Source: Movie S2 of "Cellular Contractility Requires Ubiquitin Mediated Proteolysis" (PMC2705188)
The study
The authors use time-lapse microscopy of cultured vertebrate cells to study how cell contractility and shape are regulated, testing microtubule drugs, the RhoA pathway and protein degradation.

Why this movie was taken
It concerns chicken DT40 B-cells, which grow constitutively in suspension, not attached to a matrix. Two clips are labelled in the frames and appear to play one after the other. Clip A: a control DT40 cell, labelled as filmed during interphase and mitosis. Clip B: an asynchronous (unsynchronised) DT40 culture treated with nocodazole, a drug that depolymerises microtubules (2 µM in the methods). The images are greyscale and appear to be transmitted light; no fluorescent marker is mentioned. DT40 cells were grown at 37°C. A clock in minutes is printed at lower left: 0 min in the first frame (clip A), 118 min in the last (clip B); it may restart between clips. The frame interval, scale and time of drug addition are not stated.

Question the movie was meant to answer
How do the shape and surface of non-adherent cells behave over time in control medium and when microtubules are depolymerised, and does this depend on cell cycle stage?

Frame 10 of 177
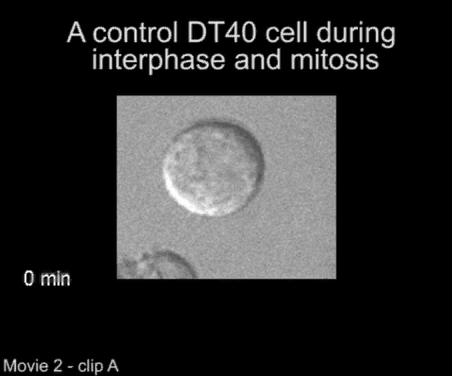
A DT40 cell is a lymphocyte that grows without matrix adhesions, so its shape is set mainly by a contest at its own surface. A thin cortex of actin and myosin II under the plasma membrane pulls inward, and the incompressible cytoplasm pushes back. When tension is even and the membrane is firmly anchored, the cell stays round; where the cortex tears or the membrane detaches, pressure drives out a bleb, which new cortex can later retract. From other work, microtubules restrain this contractility partly by holding the RhoA activator GEF-H1 inactive, so nocodazole can raise RhoA and myosin activity. The experiment asks whether such a cell, with no adhesions to pull on, keeps a stable surface through the cycle, and what happens once microtubules are lost.

At 0 min, the control cell appears to be in mechanical balance: its outline is nearly circular and smooth, with no bleb, bulge or furrow. Its granular cytoplasm shows no chromosome plate, and the label suggests it is probably in interphase, though the nuclear edge is too indistinct to prove it. Roundness alone cannot stage this cell, because an unattached cell can be round without entering mitosis. The partly visible neighbour has an irregular margin, possibly protrusions or attached debris.

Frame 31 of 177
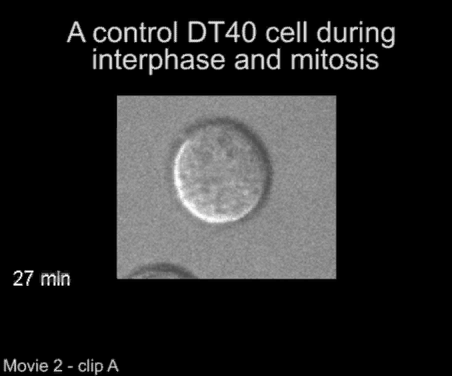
The control cell has an active surface for about 13 min and then goes quiet, so the balance seen at 0 min was momentary. At 2 to 3 min it raises short spikes and draws one flank to a point. At 4 min it is pear-shaped, with a broad, cytoplasm-filled bulge reaching beyond the field, and by 5 min it is round again. Later it shows a thin fringe at 8 min and a small flap beside a notch at 12 to 13 min.

Nothing attached pulls on it, so the force was probably internal. The spikes are more like actin-supported protrusions than blebs. The broad bulge fits myosin squeezing cytoplasm toward a weaker part of the cortex, which then pulled it back within about a minute. A neighbour passing across is less likely, because the outline runs smoothly into the bulge.

From 14 to 27 min the cell stays nearly circular, its length within 10% of its width, which suggests evener cortical tension. A curved internal boundary at 4 min may be the nuclear edge; later the interior looks uniformly granular. The cell may be entering mitosis, but no chromosome plate or furrow confirms it.

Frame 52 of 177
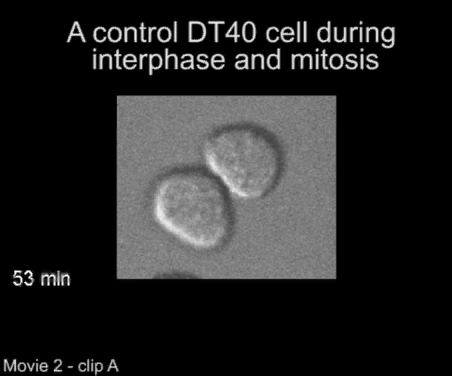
The control cell divided, so its steady roundness from 14 to 38 min, broken only by a slight elongation at 37, was very probably mitotic rounding, as I had suspected. At 39 min it is elongated and a furrow cuts in from both sides; curved bands inside each half may be separating chromosome sets. By 40 min two daughters lie side by side, each still with a central band. From other work, the anaphase spindle activates RhoA at the equator, where actin and myosin II build the contractile ring. Whether the daughters have fully severed cannot be seen here.

Surface instability returned almost at once. At 42 min one daughter has a lobed bulge on the side away from its sister, which is gone at 43. The sister bulges at 44 to 45 min, and from 47 to 49 both are strongly misshapen, one with broad lobes. By 53 min both are compact ovals. From other work, actin and myosin leave the poles during mitotic exit and gather at the cell centre (PMC8490981); weakened poles under leftover contraction would probably bulge like this. In this cell, the rounded mitotic phase was quieter than the periods before and after it, without any drug.

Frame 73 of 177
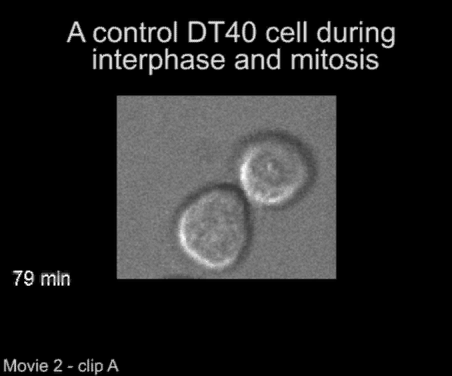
The daughters have settled into restless but mild shape changes, probably early interphase: each alternates between round, oval and pointed within a few minutes, without the large lobes seen at 47 to 49 min. Uneven cortical tension could explain the ovals. Thin extensions suggest a second process. At 57 to 58 min a faint, granule-free veil trails from one daughter beside its sister. From 73 min the other daughter has a slender tail on the side away from its sister, which shortens to a blunt point and is gone at 79. Such structures, lasting about one to five minutes, are more like actin-supported sheets or tethers than pressure-filled blebs, though actin itself is not visible here.

The sisters stay together while the pair swivels. At 74 and 77 min one tapers toward a narrow point of contact, which fits a persisting midbody bridge under tension, but simple adhesion would look similar. By 79 min both are compact again, and a rounded internal structure with a central spot in one may be a re-formed nucleus and nucleolus.

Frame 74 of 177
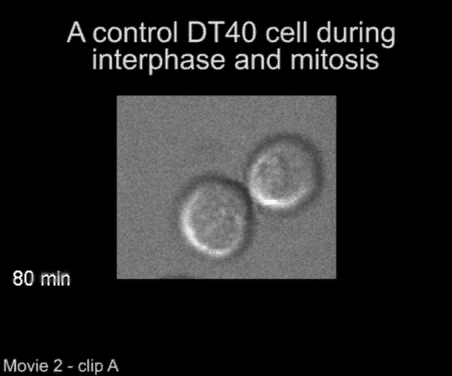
The daughters are relaxing toward spheres, a small change that fits the mild restlessness already seen. Within about a minute, the sister that was egg-shaped at 79 min, with a flattened flank and a blunt taper away from its partner, has become nearly round, and neither cell shows a bleb, tail or veil. Cortical tension has probably evened out around its surface. A change this quick needs only redistribution of actin and myosin already in the cortex, though a slight tilt of a floating cell could also make it look rounder.

The sisters have shifted a little but still touch, so the contact holds without visibly stretching either one; a midbody bridge and simple adhesion remain equally possible. The ring with a central spot in the other daughter is no longer distinct. A nucleus could have rotated or left the focal plane, but my nucleus and nucleolus reading is now weaker.

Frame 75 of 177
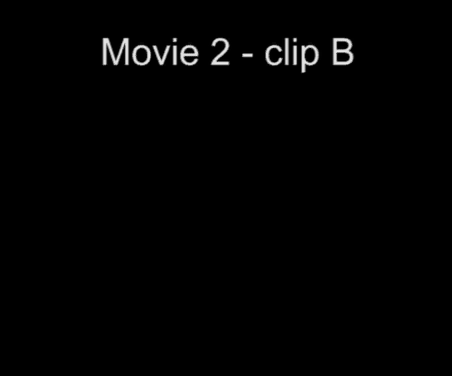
No cell is in view: the control clip has ended and a title card introduces clip B, so the daughters' disappearance is an edit, not a biological event. The control lineage was last seen at 80 min as two nearly round, touching sisters, with their final separation unresolved.

That one lineage sets the baseline for the drug clip. Undrugged DT40 cells can bulge and recover within a minute or two in interphase and again during and just after cytokinesis, yet stay smooth and round from rounding up to anaphase. Shape change alone will therefore not show a nocodazole effect; it would have to be larger, more frequent or more persistent than this. If microtubule loss frees GEF-H1 to activate RhoA, stronger myosin contraction should exaggerate the bulging. Cell cycle stage will complicate the comparison, because the next culture is unsynchronised and, from other work, nocodazole arrests cells in mitosis by preventing spindle assembly. Such an arrested cell might stay round, or, having lost its spindle microtubules too, might contract: an attached fibroblast filmed in the same study did so from mitotic entry onward.

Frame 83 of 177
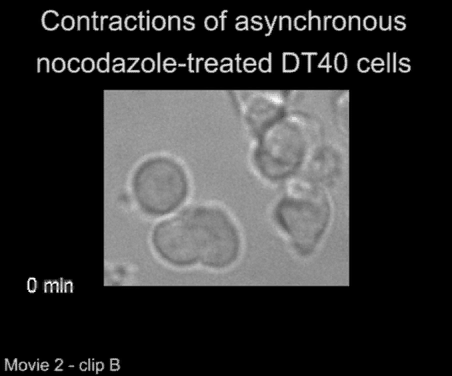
The nocodazole-treated culture already contains cells in very different mechanical states at the restarted 0 min, so there is no pre-drug starting point for these cells. One cell is a smooth sphere, which implies even cortical tension. It could be in mitosis, perhaps arrested without a spindle, but a resting interphase cell would look the same and no condensed chromosomes can be made out.

Its neighbour is two-lobed, with a sharp notch on one flank and a shallower dip opposite. A band of contracting cortex could be squeezing cytoplasm into a broad bulge, as RhoA activation after microtubule loss would predict. Two touching cells, or a division begun before the drug acted, are equally possible; movement of cytoplasm between the lobes would favour a single cell.

In the crowded group, one cell tapers to a blunt point, suggesting uneven tension or pulling by neighbours. The control cells showed similar shapes, so no drug effect is established yet; persistence and repetition will be the test.

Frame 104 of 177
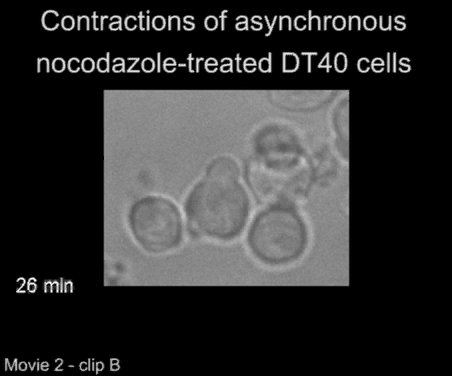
The nocodazole-treated cells are cycling between collapse and recovery within minutes, far more often and more persistently than the control lineage. All four main cells deform and re-round several times in 26 min. The two-lobed middle cell is a single sphere by 1 min, which strongly favours one cell over two; it has a small dense part and a wide pale one at 5 and 15 min, is compact at 16 and 23, and extends a round bleb at 26. The sphere beside it is lobed at 3 to 5 min, round at 6, lobed at 14 to 15, round at 16 to 18, in three lobes at 20, and round again by 23. The upper cell forms a pale sac at 9 min, regains a compact body by 18, and shows a sac again at 26.

Probably RhoA-driven myosin squeezes part of the cortex, forcing cytoplasm into a weaker region until new cortex pulls it back. From other work, nocodazole raises RhoA activity in a T-cell line, and T lymphoblasts also bleb in the drug (PMC2808253). Recovery argues against simple apoptotic blebbing. No main cell stays round throughout, but this does not stage them, since cells arrested in mitosis without microtubules can contract too.

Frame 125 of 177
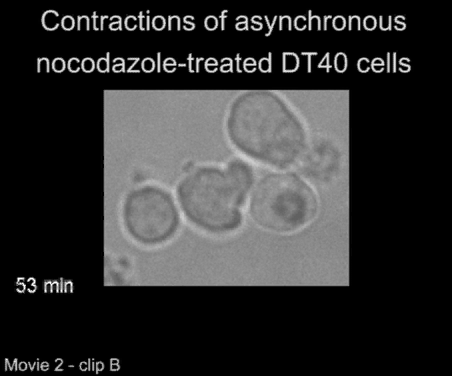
The nocodazole-treated cells keep contracting and recovering in repeated rounds, so the response is sustained and reversible. The middle cell is round at 30 to 31 min, lobed at 33 to 34, round at 36, a dense cap under a pale bulge at 39, round at 43 to 45, narrow with a pale side bulge at 48, round at 50 to 51 and notched at 53. It thus returns to one sphere about every 5 to 7 min. Probably myosin tightens one band of cortex, driving cytoplasm into a weaker region; tension then relaxes or shifts, and new cortex draws the bulge back.

Each cell seems to run its own cycle: at 45 min the middle and right cells are compact while the left one is pinched and the upper one angular, which argues against a shared mechanical disturbance. All four look compact together at 51 min, but within two minutes the middle one is notched. At 53 min the right cell shows a dense core within a pale outline, possibly a contracted body seen through its bulge. The upper cell looked similar at 35 min and recovered, so death need not follow. The left cell is lobed at 31, 39 and 45 to 48 min, so none stays round for long.

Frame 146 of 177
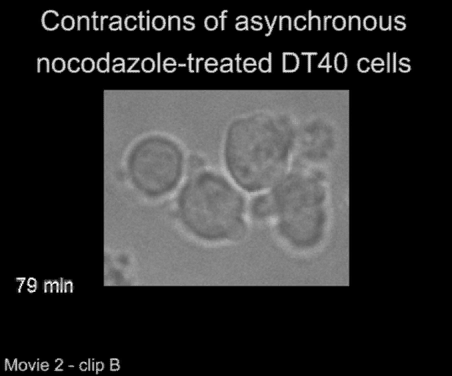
The nocodazole-treated cells are still going through large contractions and recoveries, and the right cell shows how far one can go. Its dense core stays beside or within a pale bulge through most views from 53 to 71 min, while the pale part repeatedly changes outline. At 73 min it is a dumbbell of two similar lobes and at 74 a single compact body. Probably myosin-driven squeezing moves most of the cytoplasm into the bulge, which builds its own cortex and takes in the remnant. By 78 min it has a small knob again and at 79 it is lobed. That recovery weakens the death reading of the dense core.

The left cell shows that rounds can be much quicker: it is lobed at 56 min, round at 58 to 59, collapsed from 60 to 63, round at 64 to 65, reduced to a dense core with pale bulges at 68 to 69, and round from 71 to 73. Recovery can take one or two minutes. The middle cell is three-lobed at 54 min, then mostly compact from 55 to 70 apart from small knobs and a thin spike, bulges at 71 to 75 and is round at 76. The lull is therefore a pause between contractions, though its cell cycle stage cannot be read.

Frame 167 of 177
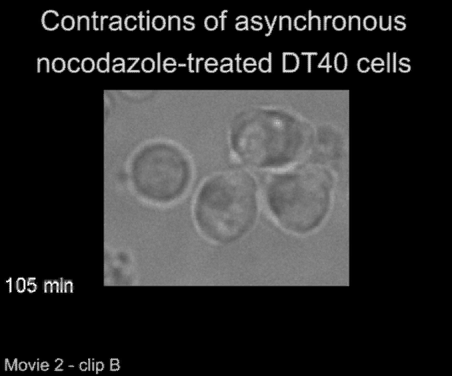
The nocodazole-treated cells are still cycling between contraction and recovery at 105 min, with no sign of tiring, so the contractile machinery is being reactivated repeatedly rather than discharging once. The right cell, lobed at 79 min, is round from 81 to 84, has a ragged flank at 85 and a dense knob at 90, is round at 93, and bears the knob again by 95. From 100 to 104 min a dense core sits beside a broad pale bulge, and by 105 it looks nearly whole, though still darker on one side. Probably local myosin contraction drives cytoplasm into a weaker region, where new cortex then evens out the tension.

The left cell also alternates: it bears a dense knob at 81 to 83 min, is round at 89, lobed at 91 to 93, round at 96 to 98, lobed at 100 to 101 and smooth again by 104. The middle cell now deforms in most views, with a dense core and two pale lobes at 89 min, two lobes at 96 and several at 101, although overlap may exaggerate some of these. Drifting neighbours make the upper cell harder to follow; the small dense body below it at 100 min is probably its own knob, since a knob is joined to it at 99.

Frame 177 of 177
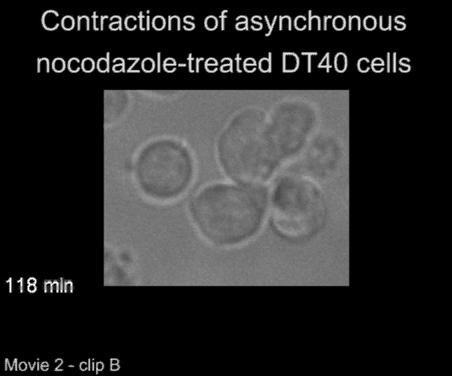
The nocodazole-treated cells are still oscillating at the end, at the pace seen earlier. The left cell completes two rounds in 13 min: smooth at 105 min, lobed at 108, bulging on opposite sides at 109, round from 111 to 113, drawn into a body and narrow knob at 115, pinched in two at 116 and round at 118. Its bulges emerge in different directions, so the weak cortical site is probably not fixed, unless the floating cell turned between rounds. Probably contraction builds at one place, new cortex restores the sphere, and RhoA-myosin activity rises again elsewhere.

The right cell has a dense core again at 106 min and a knob at 108, is whole at 111, and has a dense core beside a pale region by 114 to 115. The middle cell looks small and dense at 109 but broad at 111, more likely cytoplasm shifting out of focus than volume change. The upper cell ends two-lobed.

Every main cell deforms repeatedly, unlike the control's quiet mitotic phase. The stage of no treated cell can be read, and contraction itself does not exclude mitotic arrest, so cell cycle dependence under nocodazole remains untested here, and RhoA itself was not seen.

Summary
DT40 cells have no matrix adhesions to pull on, so cortical tension and cytoplasmic pressure largely set their shape. Probably, where actin-myosin tension is uneven, cytoplasm is squeezed into a weaker region until new cortex pulls it back. The control cell was round at 0 min, raised spikes at 2 to 3, bulged at 4 and was round again at 5, with small protrusions until about 13. It stayed smooth and nearly round from 14 to 38 min, very probably in mitosis, and was furrowing at 39. Its daughters bulged from 42 to 49 min, then changed shape more mildly and were still touching at 80 min.

In the nocodazole clip, whose clock restarts, all four main cells repeatedly lost and regained compact shapes through 118 min, often within a few minutes. The middle cell returned to a sphere about every 5 to 7 min between 30 and 51 min, the right cell kept a dense core and pale bulge for most of 53 to 71 and recovered by 74, and the left cell made two rounds between 105 and 118. From other work, microtubule loss raises RhoA activity, partly through GEF-H1 release (PMC2808253); neither was visible here.

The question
The movie answers this partly. Without adhesions, the control cell still deformed outside the rounded mitotic phase (2 to 13 and 42 to 49 min), so spontaneous bulging does not require nocodazole. It was quiet from 14 to 38 min, and the division at 39 to 40 min supports a cell cycle dependence in control medium, though in a single lineage. With nocodazole, large deformations recurred for about two hours, against brief episodes in the control, which fits increased contractility. Those cells have no pre-drug record, and the clips show different cells with different optics. No treated cell could be staged, and contraction does not exclude mitosis: an attached fibroblast in the same study contracted for hours after entering mitosis in nocodazole. Whether the drug response depends on stage in DT40 cells remains untested here.

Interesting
1. The right treated cell showed a dense core inside or beside a pale bulge (53 to 71 min), then became a single compact body (74 min). Most of its fluid cytoplasm may enter the bulge while the nucleus and organelles stay behind. The recovery is fairly clear; the core's contents are a guess. Label DNA, membrane and cytoplasm, and image in three dimensions.

2. The left treated cell bulged in different directions within 13 min (105 to 118 min), and neighbours were often out of phase. Each cell may generate its own contraction cycle, with a weak site that moves. I am moderately sure, since cell rotation could shift the apparent site. Track a surface mark with myosin and RhoA reporters at short intervals.

3. A control daughter bulged on the side away from its sister about three minutes after furrowing was first seen (42 min), and both were misshapen at 47 to 49 before becoming milder. Leftover cytokinetic contractility acting on weakened poles could destabilise the cortex at mitotic exit. My confidence is low, from one division. Film many divisions, with and without inhibition of Rho kinase or GEF-H1 after furrowing.

